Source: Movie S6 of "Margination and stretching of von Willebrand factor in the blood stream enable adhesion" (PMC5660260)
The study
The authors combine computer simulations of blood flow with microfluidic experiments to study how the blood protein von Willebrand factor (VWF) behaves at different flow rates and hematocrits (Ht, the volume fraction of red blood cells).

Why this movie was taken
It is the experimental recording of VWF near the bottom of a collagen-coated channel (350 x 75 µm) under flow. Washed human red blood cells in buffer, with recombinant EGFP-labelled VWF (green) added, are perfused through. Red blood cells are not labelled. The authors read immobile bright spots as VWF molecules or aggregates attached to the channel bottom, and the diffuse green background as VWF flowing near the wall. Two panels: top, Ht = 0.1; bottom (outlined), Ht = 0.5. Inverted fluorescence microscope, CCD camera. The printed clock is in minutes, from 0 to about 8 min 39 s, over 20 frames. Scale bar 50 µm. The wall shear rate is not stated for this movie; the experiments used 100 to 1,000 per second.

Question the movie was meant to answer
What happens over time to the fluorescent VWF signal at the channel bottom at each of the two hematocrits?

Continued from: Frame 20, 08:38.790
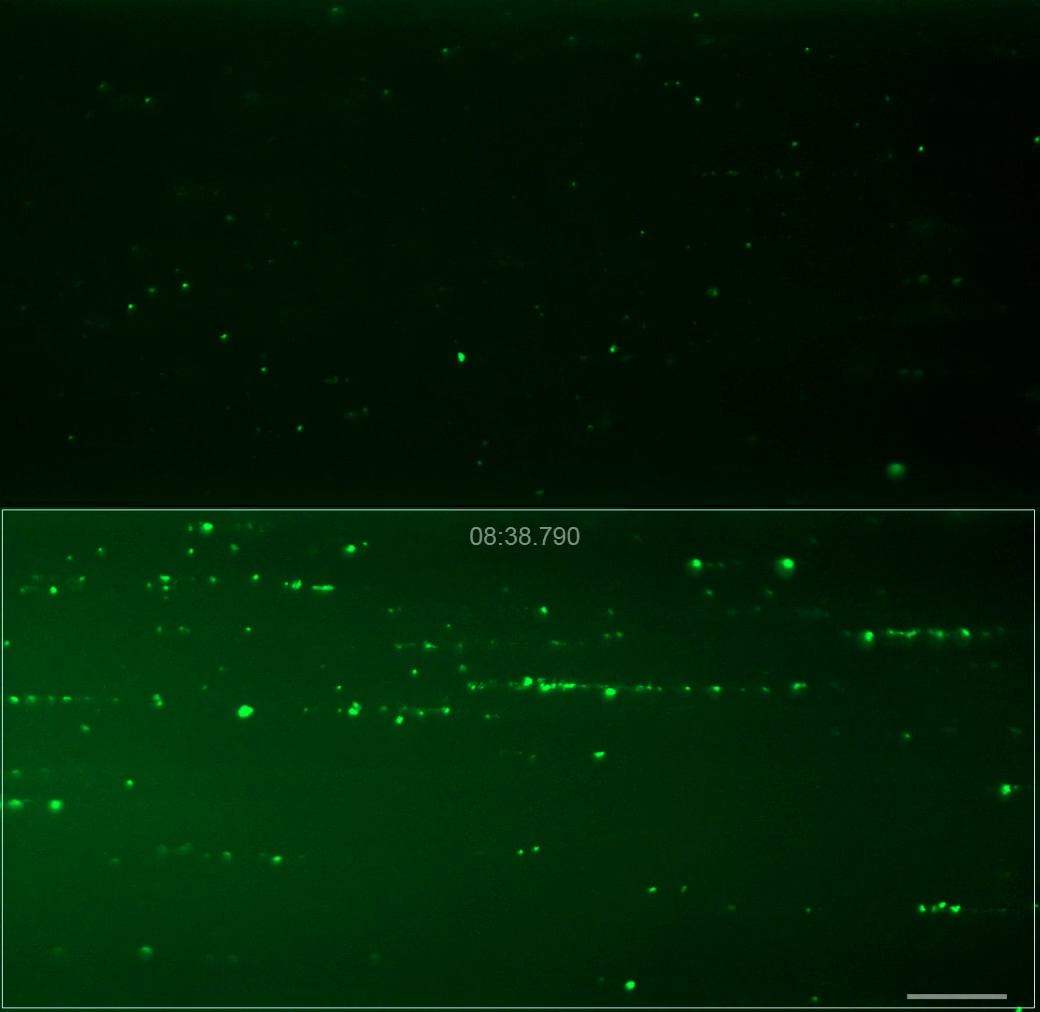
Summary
VWF attaches to collagen mainly through its A3 domains, while flow both delivers it and pulls on it. At clock zero the Ht 0.5 floor already carries more and brighter deposits than the Ht 0.1 floor, several of them in flow-aligned rows. By 02:43 new deposits have settled at Ht 0.5. By 05:27 separate spots fill the gap downstream of one large deposit, and rows keep extending to 08:38. Attached VWF also creeps, jumps, regroups and disappears, probably as groups of collagen bonds fail and re-form, while the largest deposits hold. At Ht 0.1 small spots arrive, slip and vanish; their number grows, but coverage stays sparse.

The diffuse signal rises at Ht 0.5 through the whole movie, about doubling at mid-field and spreading into the formerly dark downstream end. At Ht 0.1 it is nearly flat. This fits more VWF near the wall in the dense suspension, probably through red-cell-driven margination, which simulations predict to be weaker at low hematocrit (PMC12687593).

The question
At Ht 0.5, bound VWF increases by roughly 60% and its flow-aligned rows grow, while the diffuse signal read as near-wall flowing VWF about doubles. At Ht 0.1, lasting spots also increase by a half or more, but from so low a base that the floor gains only about one seventh as much bound signal, and the diffuse signal stays low. The frames at 00:00, 05:27 and 08:38 show this best.

The movie answers the descriptive question clearly, but supports the cause only partly. VWF is already attached at clock zero, there is one recording per hematocrit, and the shear rate is not given. Deposits that stay put do not brighten, so stronger illumination is unlikely to explain the diffuse rise, but out-of-focus light and unresolved bound VWF remain possible. At the study's shear rates the suspension should cross this field in under a second, so a rise lasting eight minutes probably needs something slower than margination alone, such as a growing bound layer or a changing supply. Identical final Ht 0.1 images add little.

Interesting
First, Ht 0.5 deposits build rows along the flow. Clear shedding or splitting was not seen: faint VWF behind one creeping aggregate predates it, and the lobe that left the largest deposit had been added shortly before. Sliding pieces do stop beside older VWF, so bound VWF may capture passing VWF, though fragments could also re-bind. Adding VWF in a second label after the first has bound would separate the two.

Second, at Ht 0.1 a pair of spots moves about 35 µm downstream between 02:43 and 08:38, while their spacing opens and closes between about 2 and 9 µm. One stretched VWF strand or aggregate may link them, the rear spot catching up each time its bonds fail. In other work free VWF stretches only above about 2,000 per second (PMC12687593), so any stretching here probably needs a tether. I am fairly confident they are the same pair, less so of a link. Faster, higher-resolution imaging and a flow stop to look for recoil would test it.

Third, the very largest deposits barely move, which would fit more collagen bonds sharing the drag. Yet most small deposits hold too, and one bright late arrival slid and vanished, so size alone is a weak predictor; time since attachment may matter as much. Tracking movement against brightness and age, while varying shear or using VWF with a defective A3 domain, would test it.

